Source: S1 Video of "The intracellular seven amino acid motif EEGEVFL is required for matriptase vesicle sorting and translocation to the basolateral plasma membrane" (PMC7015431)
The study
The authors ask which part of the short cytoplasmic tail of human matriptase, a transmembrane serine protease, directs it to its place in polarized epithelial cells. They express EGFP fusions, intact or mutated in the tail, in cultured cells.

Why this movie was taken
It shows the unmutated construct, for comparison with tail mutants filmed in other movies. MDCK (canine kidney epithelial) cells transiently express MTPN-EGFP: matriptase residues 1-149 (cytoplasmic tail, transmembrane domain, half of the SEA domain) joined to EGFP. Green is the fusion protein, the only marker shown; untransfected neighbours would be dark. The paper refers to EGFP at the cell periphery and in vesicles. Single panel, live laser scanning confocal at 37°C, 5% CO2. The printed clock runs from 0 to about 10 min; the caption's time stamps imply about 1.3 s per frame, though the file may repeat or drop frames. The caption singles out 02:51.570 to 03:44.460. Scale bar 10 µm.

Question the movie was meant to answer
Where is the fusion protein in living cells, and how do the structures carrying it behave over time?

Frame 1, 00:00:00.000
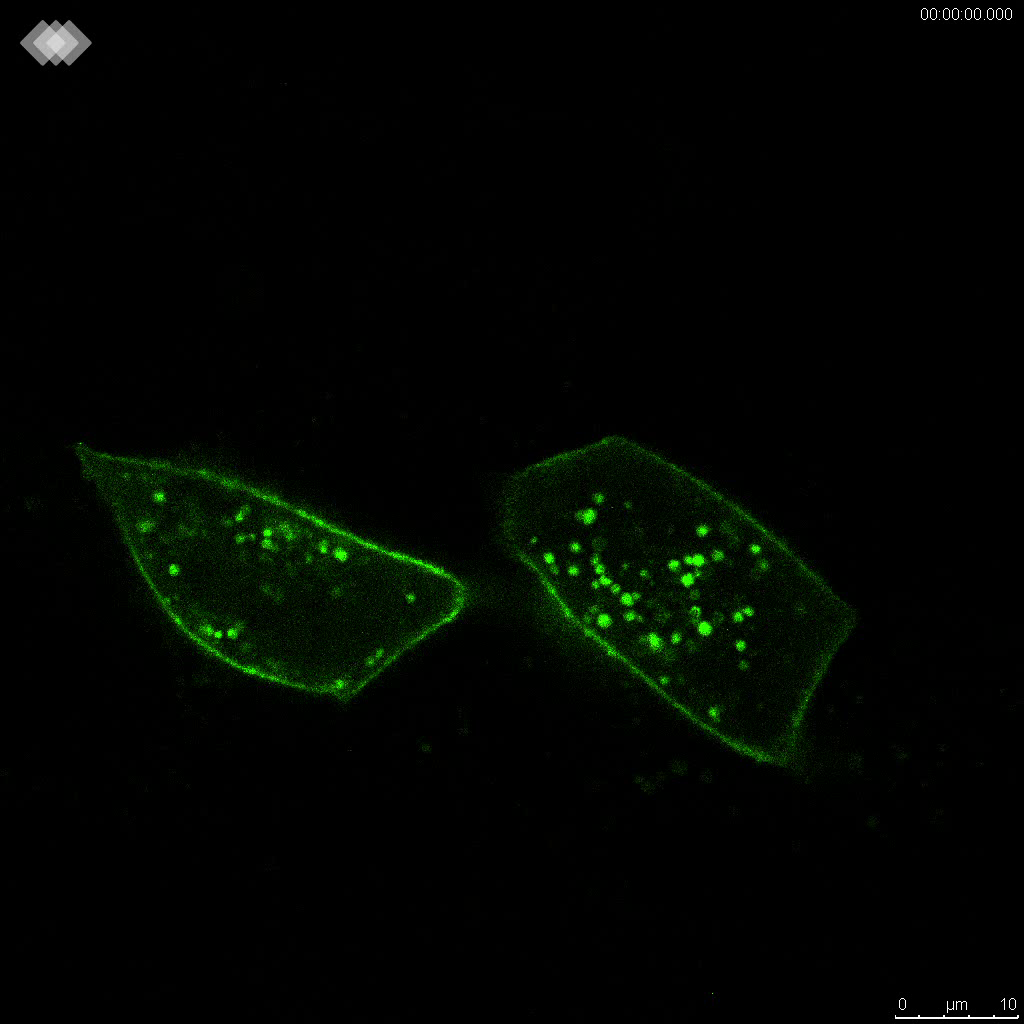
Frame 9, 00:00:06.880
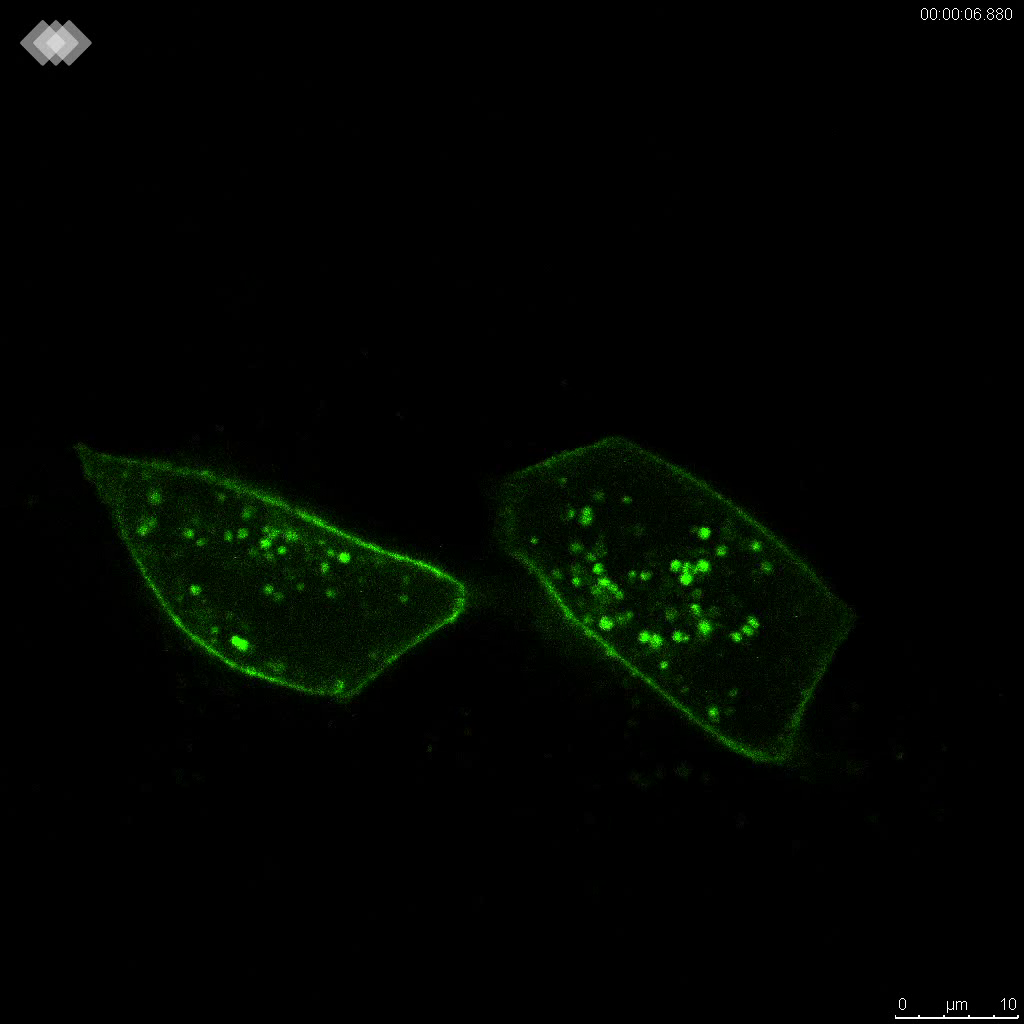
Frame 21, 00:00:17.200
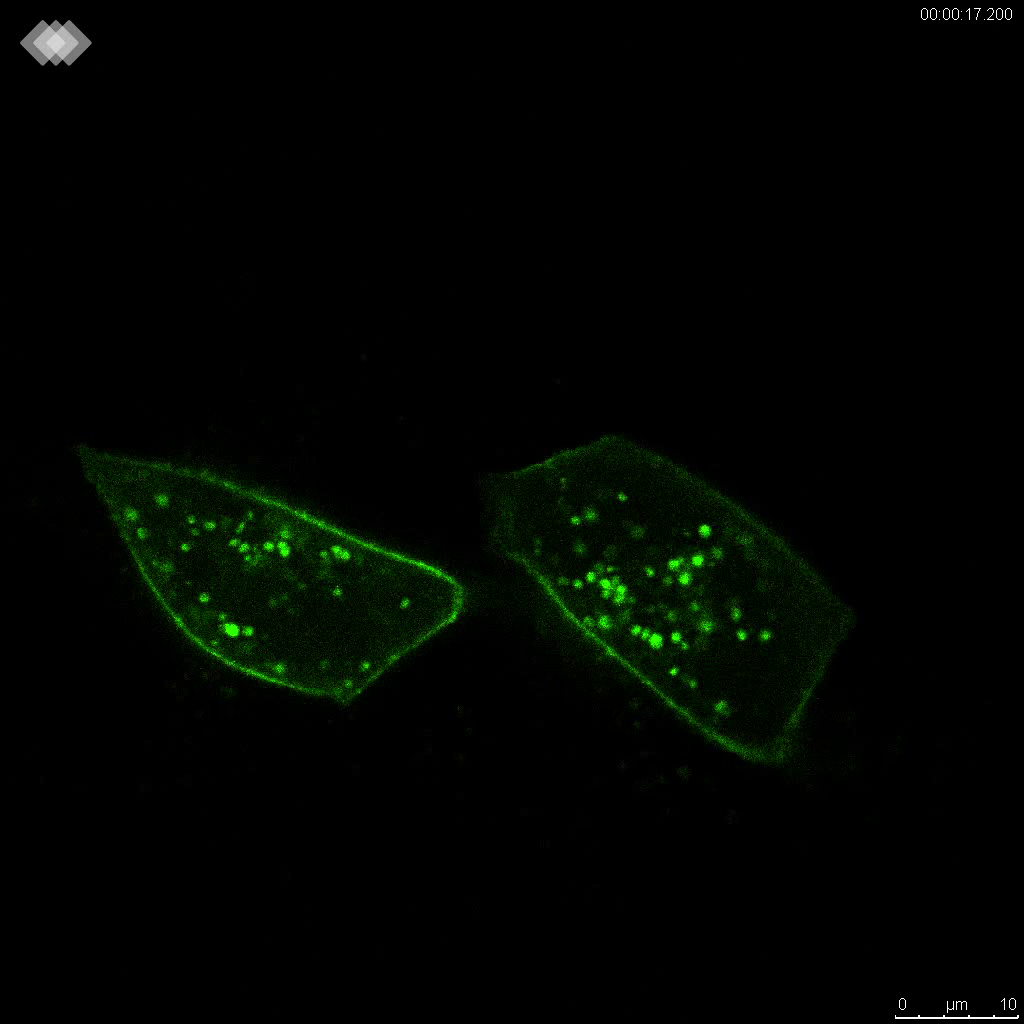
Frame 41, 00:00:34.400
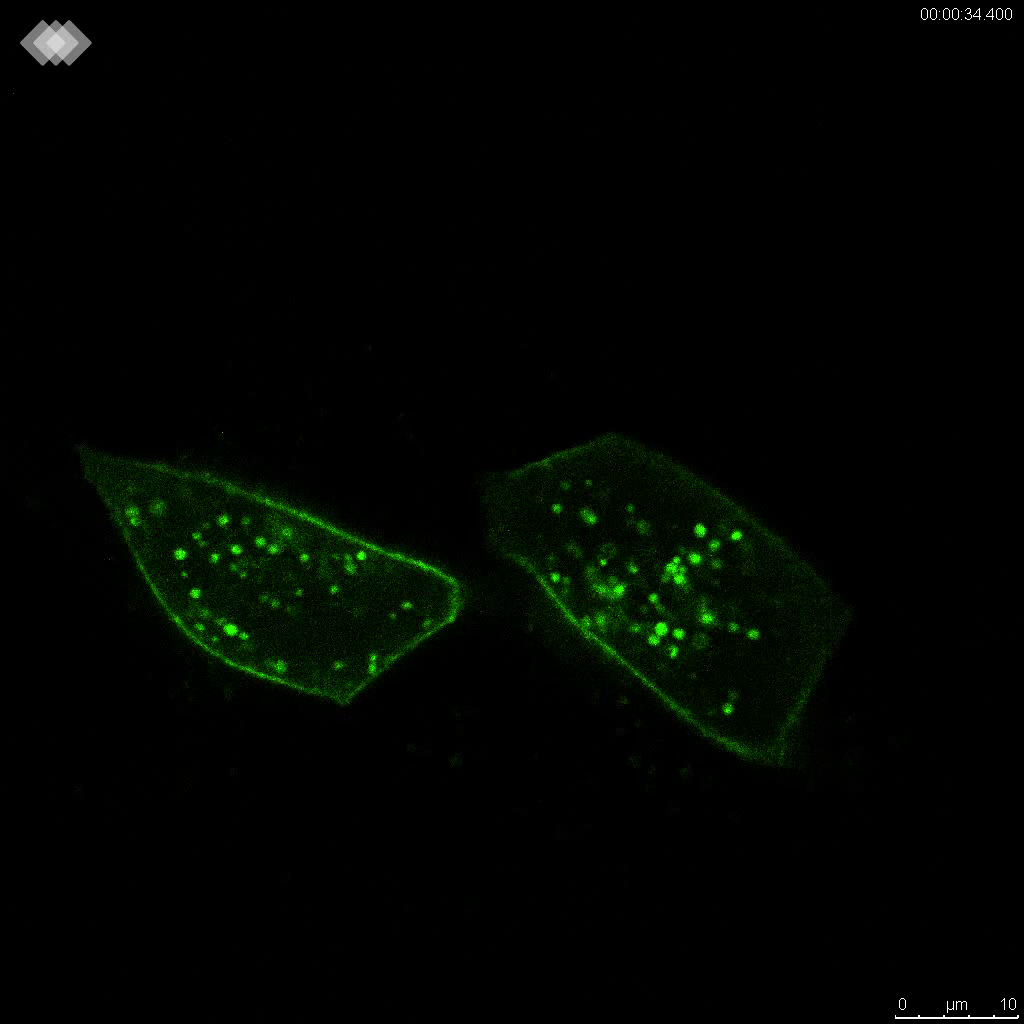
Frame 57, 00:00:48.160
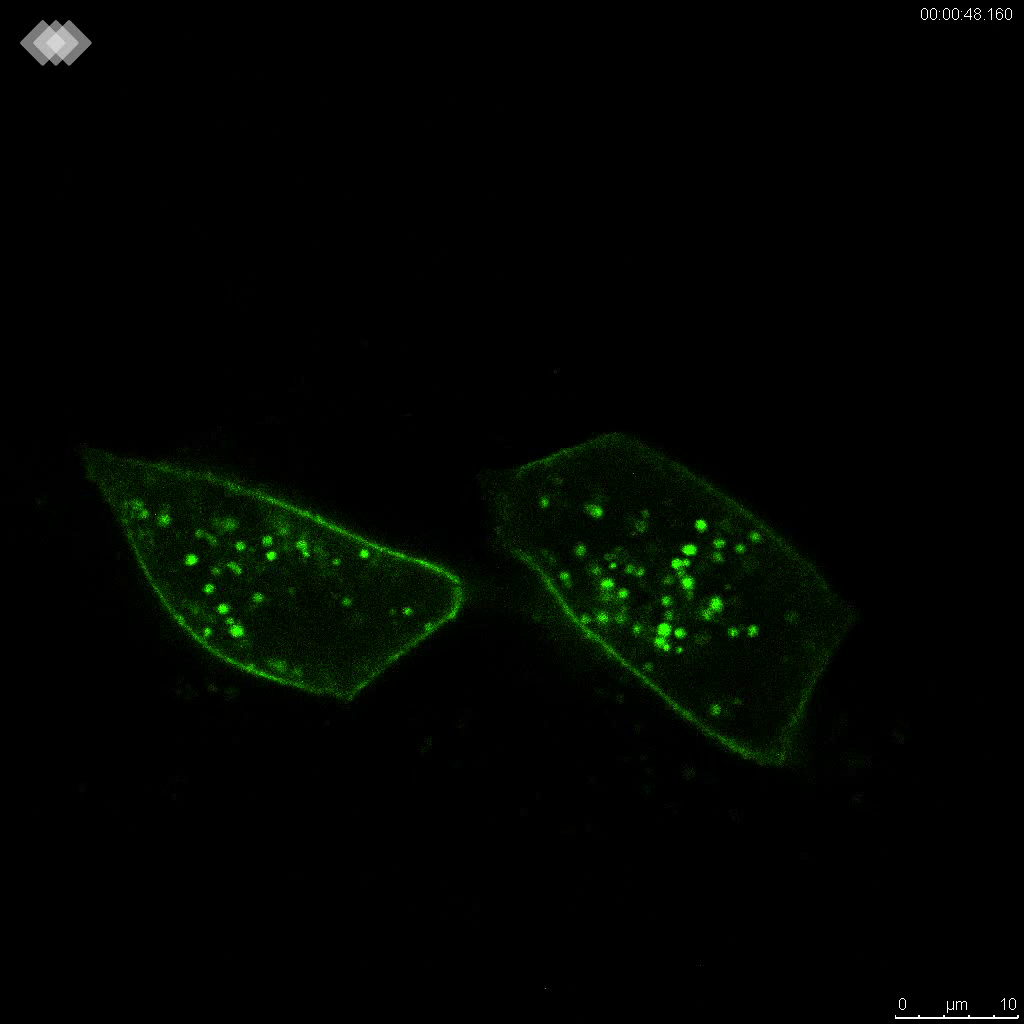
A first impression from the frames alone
One site near the left cell's tip is repeatedly occupied by MTPN-EGFP vesicles, including different ones, across ten minutes. Seen: a vesicle sits about 3-4 µm inside the tip at 00:00. A vesicle lies within roughly 1-2 µm of that place in most sampled frames to about 02:21. A different vesicle reaches it by a tracked ~7 µm run at 05:13-05:27 and stays near it until about 08:00. Another is there at 10:00. There are gaps, at least some of them when focus shifts. Inference: the cell may have a fixed capture site, such as a microtubule end, an actin or septin patch, or a pocket between nucleus and membrane, and not only vesicles that happen to be caged. Established: endosomes can be tethered or immobilized locally, but recurrent use of one spot by this cargo is not explained by the background.

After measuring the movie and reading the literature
Vesicles linger in a small cell-tip pocket
In one filmed cell, different protein-carrying vesicles linger for minutes in the narrow space between the probable nucleus and one tip, but only 4 of 11 tracked ones rest within 1 µm of the busiest point, which random placement in that small space does not clearly rule out, so a special docking site is not shown.

A fixed docking site is not shown. The tests that would decide it, 3D tracking with cytoskeletal and nuclear labels and more cells, cannot be run on this one-plane, one-marker movie, and the random-placement test that could be run was not significant.

What is seen, in one cell: vesicles carrying MTPN-EGFP keep turning up about 4 µm inside the left cell's tip. The best point has a vesicle within 1 µm in 66-73% of frames. Two vesicles supply most of this, at 3-177 s and 322-482 s, each wandering 0.4-0.5 µm rms. The second is a newcomer: it runs in some 6-7 µm from the left at about 313-327 s, overshoots and drifts back. The first reader's sequence is largely right.

"One site" is too strong. Of 11 tip tracks, 4 rest within 1 µm of the point and 7 do not (medians). The two long dwellers rest 0.86 µm apart, and others up to 2.3 µm from the first. Together they trace a band along the vesicle-free, probably nuclear, area.

Does the cell hold vesicles at a point, or have they little room? The tip space they reach is about 19 µm2. Scattering whole tip tracks at random within it gave a point as heavily used in 9% of trials, though the real site was picked afterwards. Without the two longest tracks, the site is used no more than the rest of the tip (0.18 against a median of 0.15). Four visitors of 17 s or more is ordinary for this cell (63rd percentile), and vesicles elsewhere stay put for minutes. In the right cell 17.5% of positions are occupied as often, a loose comparison because vesicles are denser there.

Against this ordinary reading: the site is used in every fifth of the movie, its use is above the null average, and its vesicles wander less than the typical long track (0.34-0.55 against a median of 0.65 µm). A weak local preference therefore remains possible.

A dark patch 1.5-2 µm wide lies beside the dwellers, clear after about 344 s. It may be an unlabelled organelle narrowing the pocket; that is untested.

The mutant movies cannot test recurrence. The paper's Fig 6A' enlarges this tip but reports movement and fusion, not dwelling. Stalling of cargo at barriers, actin patches and crowded crossings is documented. I score this low: a few vesicles lingering in a tight corner.

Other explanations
1. A fixed capture site or local barrier (microtubule end, actin or septin patch): about 15%. For: the two main dwellers rest 0.86 µm apart, one vesicle was followed in and came back near the place, use persists, and tip vesicles are steadier than most. Against: 7 of 11 tip tracks rest more than 1 µm from the point, the random-placement test is not significant, no cytoskeletal label exists.
2. The same vesicle returning through focus, for the whole pattern: about 5%. Against: the 313-327 s arrival is a visible run from the left (1 event). Identity of the 593 s occupant is untested.
3. Detection, drift or focus artefact: under 5%. Spots are visible by eye and drift was corrected; focus may cause some gaps, not separately tested.
4. A dark body wedging vesicles against the nucleus is a variant of the favoured account; possible in the second half, identity and effect untested.

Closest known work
Nearest: PMC6669925 (opened, passages): lysosomes and peroxisomes stall at F-actin patches in dendrites, by physical barrier and myosin V tethering, with randomised patch positions as control. Same: cargo stopping at particular places. Differs: neurons, patches labelled, statistics. Left as new here: only that MTPN-EGFP vesicles in 1 MDCK cell linger successively in one tip pocket; no mechanism.
PMC10645962 (opened, passages): localisation-density maps and traffic jams at cytoskeletal intersections. Same: several cargos stopping locally. Differs: many tracks, cytoskeletal context.
PMC12937800 (opened, passages): vesicle pauses vary more than 50-fold in duration and are mostly microtubule-bound. Differs: not site reuse.
PMC5891429 (opened, passages): APPL1 endosomes on actin bundles induced by LARG/RHO have reduced motility. Differs: induced, labelled.
PMC7360120 (not opened, abstract in search): ELKS1 captures Rab6 cargo at nerve terminals. Differs: known molecule, synapse.

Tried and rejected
Whole-cell percentile alone: it makes the tip point look special (94-97%), but the perinuclear cluster, lower-left cortex and lower rim also form hot spots, and a zone-restricted null is fairer. The first dark-body search escaped to the cell edge, so its later numbers were discarded and redone in a fixed polygon. A raw-versus-corrected occupancy check picked up membrane spots at (428, 629) and was discarded, so robustness to drift correction rests only on raw resting-centre distances. The linker lost the run start; it was read from frames and spot positions. Mutant movies cannot serve as controls. Not done: occupancy by focal phase, and a null with an independently drawn nucleus.

